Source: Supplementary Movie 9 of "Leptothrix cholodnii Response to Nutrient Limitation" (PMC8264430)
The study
The authors grow Leptothrix cholodnii SP-6, a bacterium that can form chains of cells wrapped in a self-secreted sheath, in a microfluidic device. They abruptly switch the medium to versions each lacking one nutrient and film individual cells and filaments.

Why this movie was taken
It is the magnesium test in the series. SP-6 cells pre-grown for 2 days in complete synthetic medium (MSVP) are filmed in MSVP-Mg, made by omitting magnesium sulphate, at 25°C. Single greyscale panel; no fluorescent marker is mentioned. The square outline is the culture chamber, nominally 100 × 100 µm and about 1.3 µm high, so cells stay in one plane and cannot grow over one another. The printed clock runs from 00:00 to 08:20; its units are not stated but are probably hours:minutes. The paper gives imaging intervals of 5–300 s for its movies in general. The length of the black scale bar is not stated.

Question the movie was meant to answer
What happens over time to the appearance, length and number of attached SP-6 cells when the medium lacks magnesium?

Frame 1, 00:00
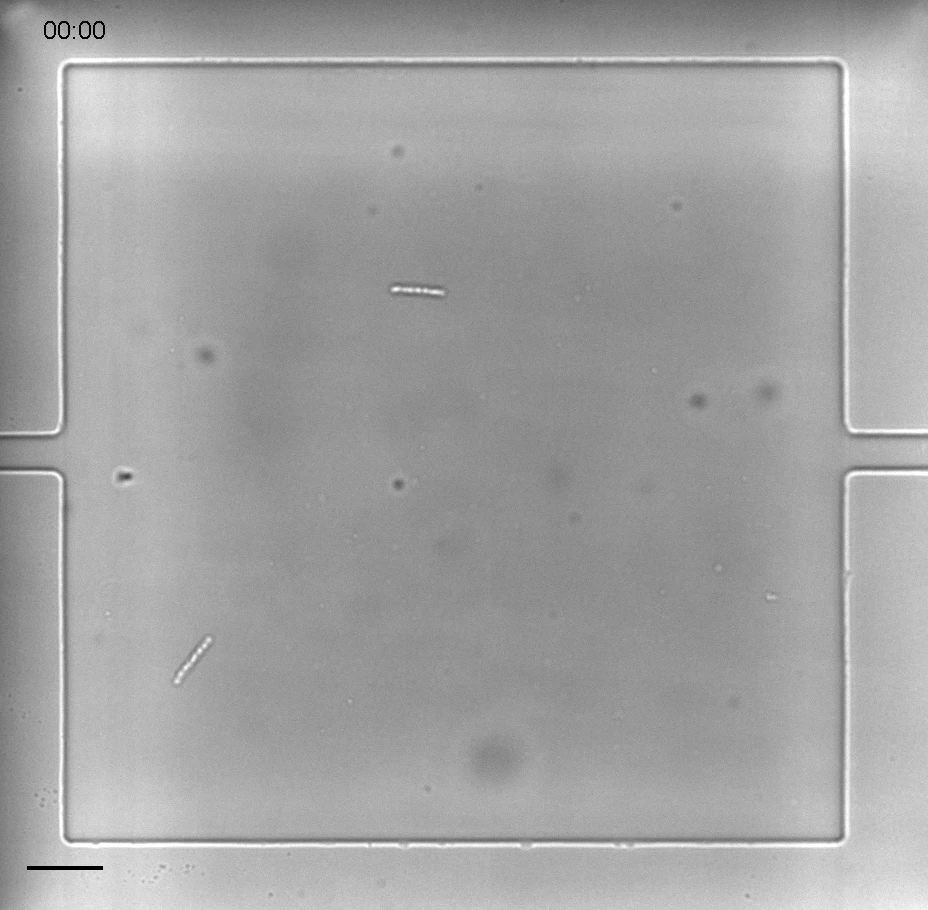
Two rod-shaped *Leptothrix cholodnii* SP-6 cells, or very short chains of cells, lie well apart in the chamber and are starting their first minutes without supplied magnesium. Taking the chamber as 100 µm wide, each is roughly 7 µm long. Bright beads run along both rods. They are probably refractile storage granules such as polyhydroxybutyrate, which this genus is known to accumulate, though without a marker neither their chemistry nor any septa between cells can be confirmed.

In complete medium, SP-6 cells elongate, divide and can stay joined end to end, secreting nanofibrils that become a shared sheath. No sheath is resolved here, but a thin one could escape this contrast. The shallow chamber keeps growth in one plane, so added length or new cells should be directly countable.

Magnesium is needed in bacteria generally to charge ATP for use, hold ribosomes together, support DNA and RNA polymerases, and bridge lipopolysaccharides in the outer membrane. The experiment asks whether cells stop growing, keep dividing on internal reserves, or lose integrity. Much of a cell's magnesium is bound to ribosomes and nucleotides, so some growth could continue at first. Both rods currently look straight and intact, giving a baseline of two.

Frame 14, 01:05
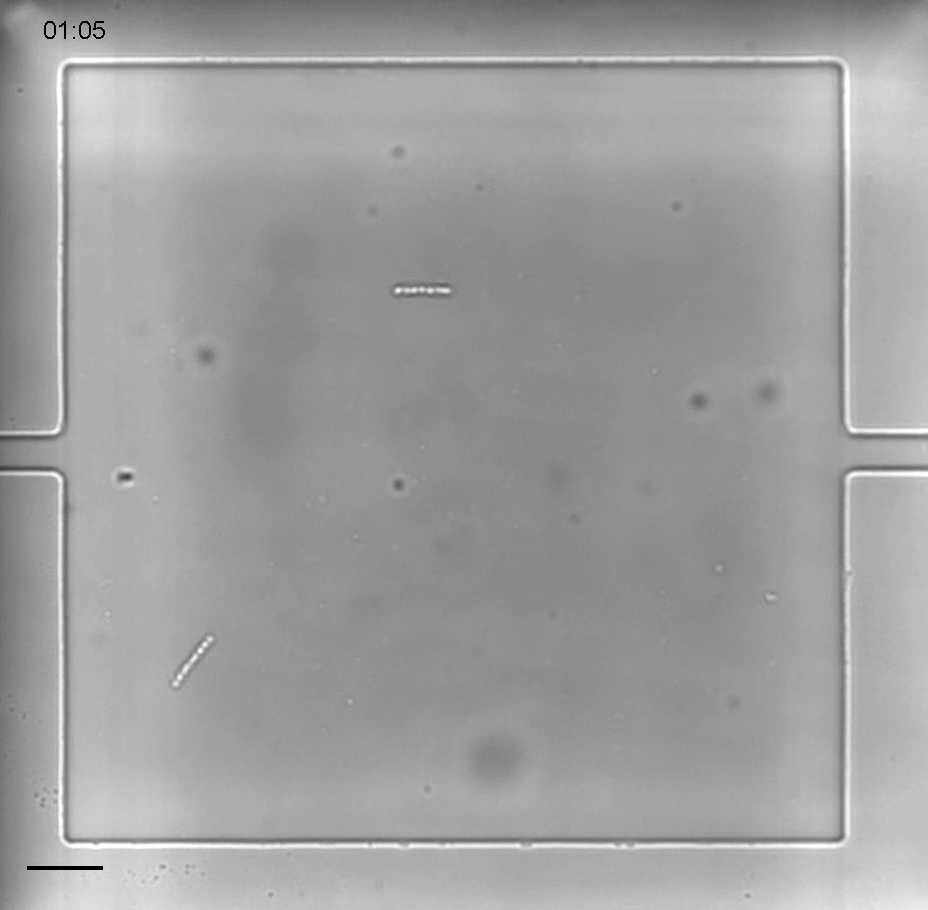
Both SP-6 rods lengthen slightly and then stop. In equally focused frames the upper goes from about 6.5 to 7.0 µm by 00:50 and sits near 6.8–6.9 µm at 01:05, while the lower goes from about 7.2 to 7.7 µm. The outermost beads of the lower rod move apart with it, so the gain is real and not glare at the ends. Wall and protein synthesis probably continue for a while on magnesium held in ribosomes and nucleotides, though slight swelling after the medium switch could add length too.

In the companion movie in complete medium, attached cells double about every 2.5 hours and would gain about a third in this time, against 6 to 7% here. Rods in the sodium-free companion also gain only about 8% in their first 65 minutes, so a slow start alone does not point to magnesium.

The count remains two, with no resolved division or separation; septa inside a rod could still be missed. The refractile beads persist. The upper rod swings by 4 to 5° and slides about half a micrometre in the first 25 minutes, then holds, so it was probably anchored only loosely at first. Neither rod bulges or lyses.

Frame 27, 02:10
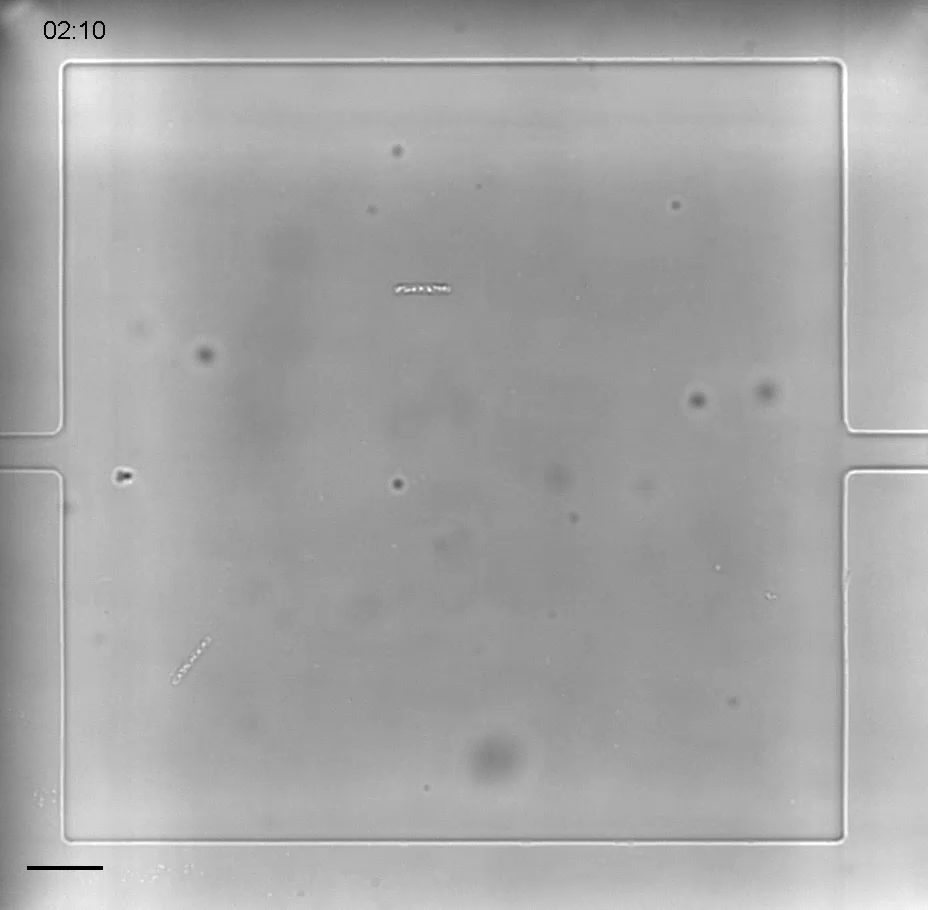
Both SP-6 rods stop growing and begin to shrink slightly. The upper eases from about 6.85 µm to 6.7 µm by 02:05, and the lower holds 7.7 µm until about 01:50 and is about 7.5 µm by 02:00–02:05, in frames of similar focus. Over the same interval a cell in the complete-medium companion movie grows from about 5.6 to 7.0 µm, so this is a true stop and not normal slow growth. The count remains two.

The stop fits magnesium shortage. In Salmonella, cytoplasmic magnesium starvation lowers ATP and cuts protein synthesis, and lowering ATP there also reduces rRNA synthesis (PMC10994381). SP-6 may do something similar. Stalled synthesis should only hold a rod at constant length, though; a small loss of length suggests that turgor is starting to fall, so the elastic wall relaxes.

Both rods keep their positions and angles, so attachment does not seem to need ongoing growth. At 02:10 the rods look fainter as focus shifts and the chamber walls thin, but the separate beads still stand out inside them, so their contents are still there.

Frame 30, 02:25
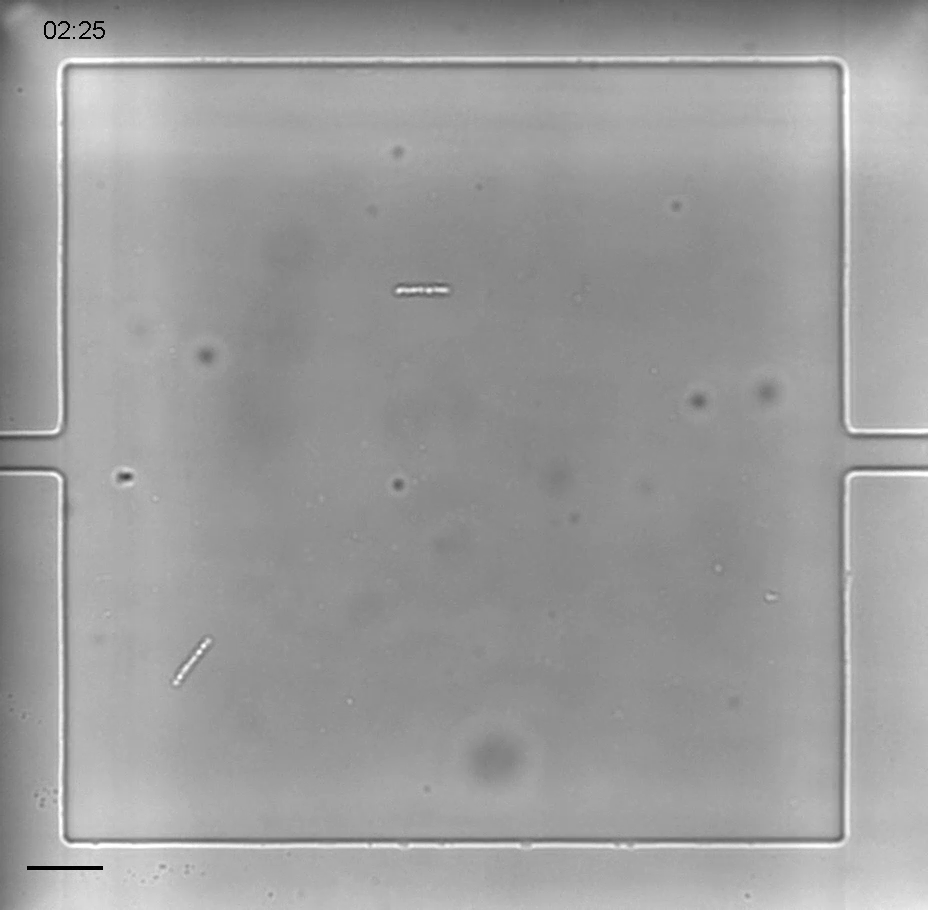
Both SP-6 rods keep shrinking. Since 02:05 the upper has gone from about 6.7 to 6.5 µm and the lower from about 7.5 to 7.2 µm, some 4 to 5% in 20 minutes if the clock reads hours and minutes. The outermost beads of the lower rod draw closer together as it shortens, so the whole cell is contracting and its ends are not simply dimming. Focus at 02:25 matches that before the 02:10 shift, so optics do not explain it.

A cell that has merely stopped growing should keep its length. A steady contraction more probably reports falling turgor, for instance from ions leaking through a membrane that can no longer be maintained, or from less ATP for pumping; neither is measured here.

The refractile beads stand out strongly again in both rods as focus returns. If they are polyhydroxybutyrate, their persistence would make sense, because in other bacteria carbon that cannot go into growth is stored when another nutrient runs short. The straight, unbroken outlines show no gross envelope failure, and the count is still two.

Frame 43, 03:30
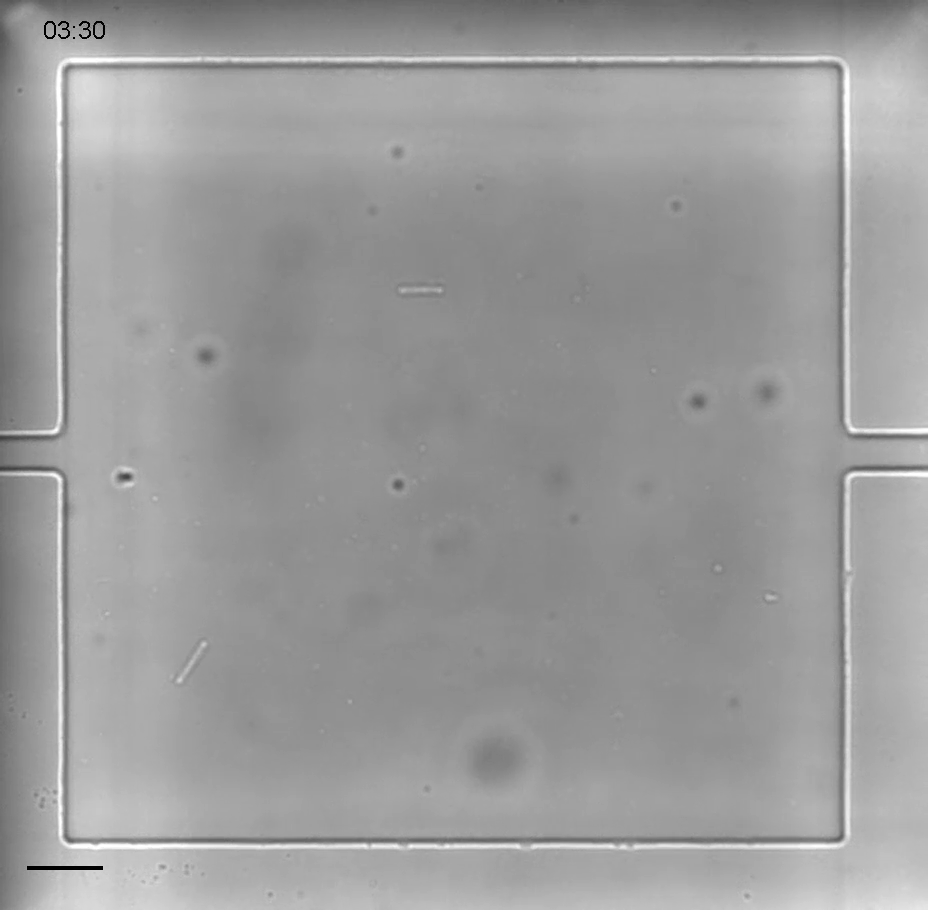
Both SP-6 rods lose their refractile contents and contract abruptly, probably through envelope failure and lysis. After shrinking to about 6.4 and 6.9 µm by 02:35, both are pale outlines one frame later, at 02:40, with the chamber walls in unchanged focus. The upper drops to about 5.7 µm and the lower to about 6.5 µm, and the lower turns by some 3°. They then creep down to about 5.4 and 6.3 µm by 03:30.

Focus cannot explain the loss: at 02:10 a defocused rod still showed strong separate beads, while at 03:25, similarly defocused, each is an almost empty outline. E. coli whose wall bursts also loses its granularity yet keeps its overall shape (PMC3869158). Lost cytoplasm would lower refractility, and the wall relaxes when pressure drops.

Missing magnesium bridges between lipopolysaccharides could have weakened the envelope. SP-6 cells are known to lyse in ion-poor water, although in a related Leptothrix strain calcium, not magnesium, prevented lysis in acidic buffer (PMC4381217). Both rods failing in the same five minutes leaves a shared trigger possible, though specks in the chamber do not move. The beads vanish too fast for ordinary polyhydroxybutyrate breakdown; they may have been expelled or have depended on dense cytoplasm. Without a viability dye, death is unproven.

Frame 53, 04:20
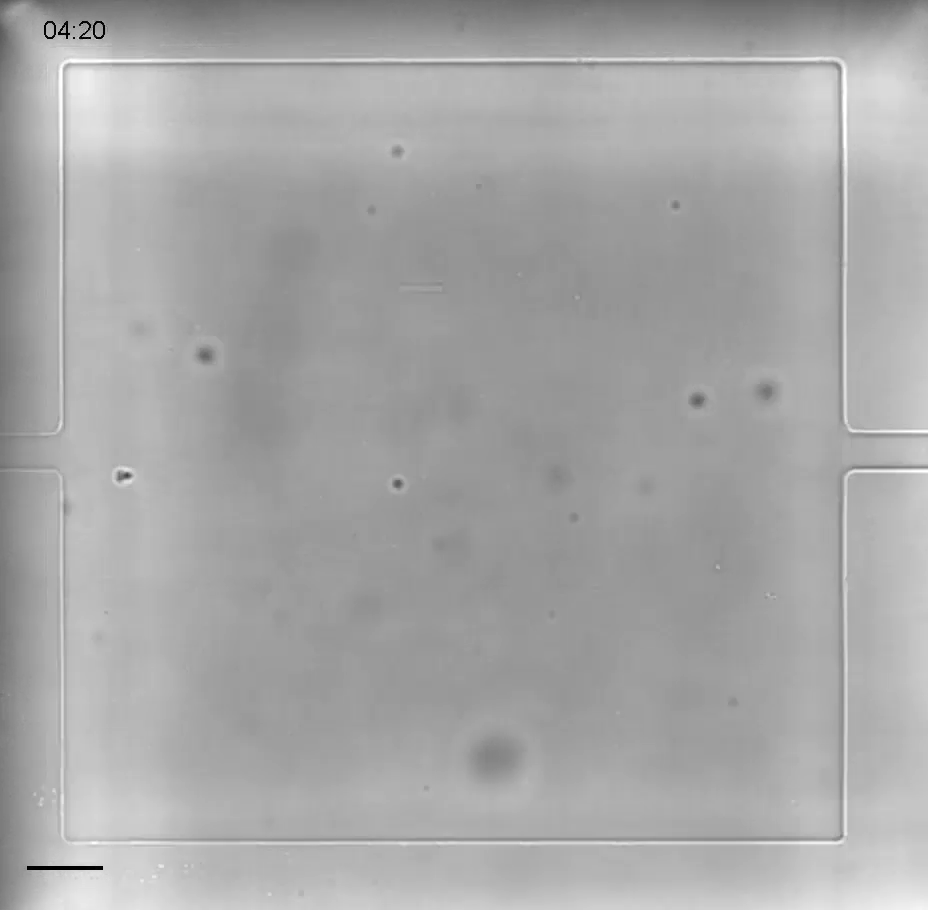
Both SP-6 rods stay inert to 04:10, with no regrowth or division. The upper is about 5.3 µm and the lower about 6.1 µm, at most 0.1 to 0.2 µm less than at 03:30, and each is a pale, straight outline held at the same angle. If the contents leaked out, the peptidoglycan wall, perhaps with sheath material, is probably holding the rod shape, and the last slow contraction would be that wall finishing its relaxation. Adhesion evidently does not need active metabolism. The lack of any return to bright, beaded rods over these 40 minutes argues against a brief osmotic shock from which they recovered; healthy E. coli shrinks by about 7% in such a shock and recovers (PMC8372035).

By 04:20 the lower rod can no longer be seen and the upper is only a faint outline. Focus shifts in the same frame, thinning the chamber walls, so the lower rod may have detached or simply lost contrast, and the count of two is unresolved until focus returns. The beaded rods of the first two hours stayed obvious through milder shifts of this kind, so an almost invisible rod is more expected if it has little left inside.

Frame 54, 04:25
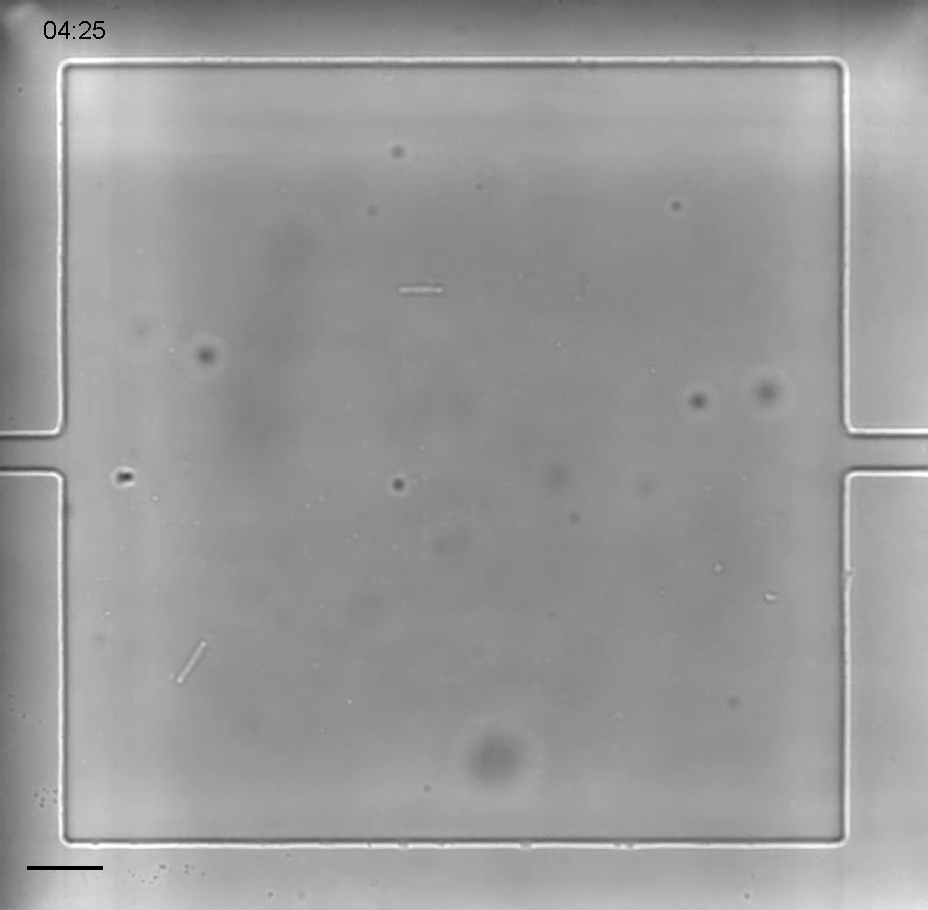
Both SP-6 rods are still attached, so the lower one did not detach at 04:20. It reappears at 04:25 in the same place and at the same angle, settling the count at two, with no division or loss. The chamber walls sharpen again in the same step, so focus hid it.

The rods keep their reduced lengths, about 5.3 µm for the upper and 6.1 µm for the lower, so growth has not resumed. Each shows a continuous pale core at about a third of the contrast it had before the collapse, and the strong row of beads has not come back. Some material may remain inside, but a relaxed wall and membranes around diluted contents could give the same weak core. Lysis with the wall left in place is therefore the likelier reading. Living cells arrested by magnesium shortage and slightly shrunken are not formally excluded, but growth arrest alone would not be expected to remove most of a cell's refractility within five minutes. Telling them apart would need a viability dye or regrowth after magnesium is restored.

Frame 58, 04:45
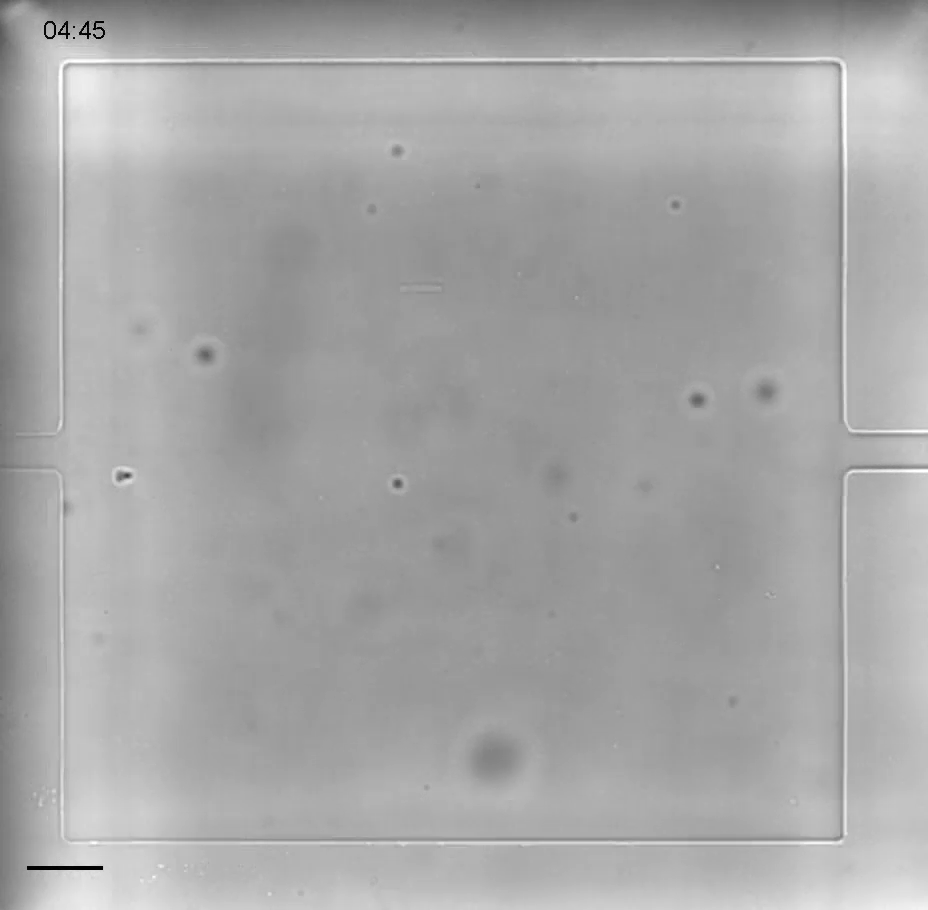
Both SP-6 rods stay unchanged: from 04:25 to 04:40, in steady focus, each remains attached at the same angle, the upper about 5.3 µm and the lower about 6.1 µm long, with no elongation or division. Their weak contrast also holds, including the brighter spots at the ends of the lower rod, so no progressive leakage or breakdown of what remains is visible. That fits emptied envelopes whose contents were lost in one step and whose walls have already relaxed. Cells halted by too few working ribosomes would also be static, but would be expected to keep their dense contents. Fifteen minutes is too short to exclude very slow growth.

At 04:45 the lower rod can't be seen and the upper is faint, but the chamber walls thin in the same step. The lower rod vanished in the same way at 04:20 and returned in place, so it is probably still attached, and this is not evidence of detachment.

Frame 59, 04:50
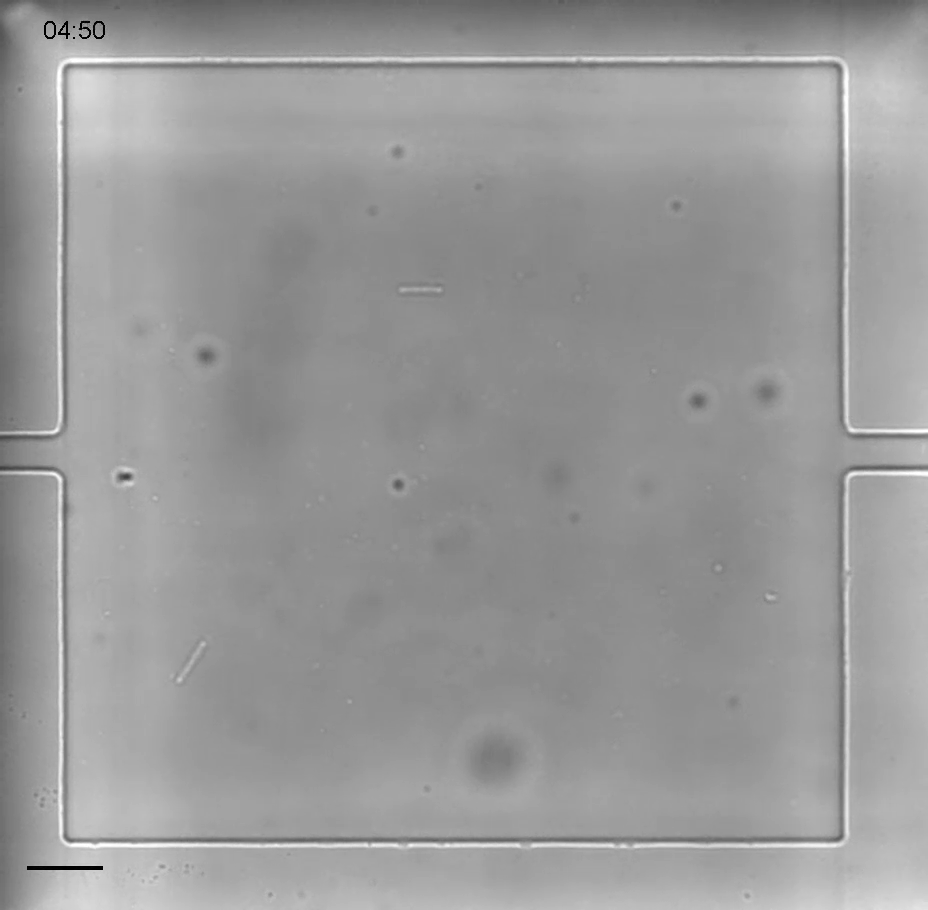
Both SP-6 rods are still attached and unchanged, so the lower one was not lost at 04:45. It returns at 04:50 in the same place and at the same angle as the chamber walls regain their dark edges, confirming that its disappearance was a focus effect. The count stays at two.

Neither rod has grown or divided: the upper is about 5.3 µm long and the lower about 6.1 µm, the same as at 04:25. The lower rod again carries a brighter spot at each end. Some material could have been retained at its poles, although light bending at the rounded ends of the wall would give the same spots in an emptied cell. A wall that was being digested would be expected to lose its straight outline, and that has not happened. An emptied wall still stuck to the surface fits this stability best, since the dense, beaded contents have not returned, but viability remains untested.

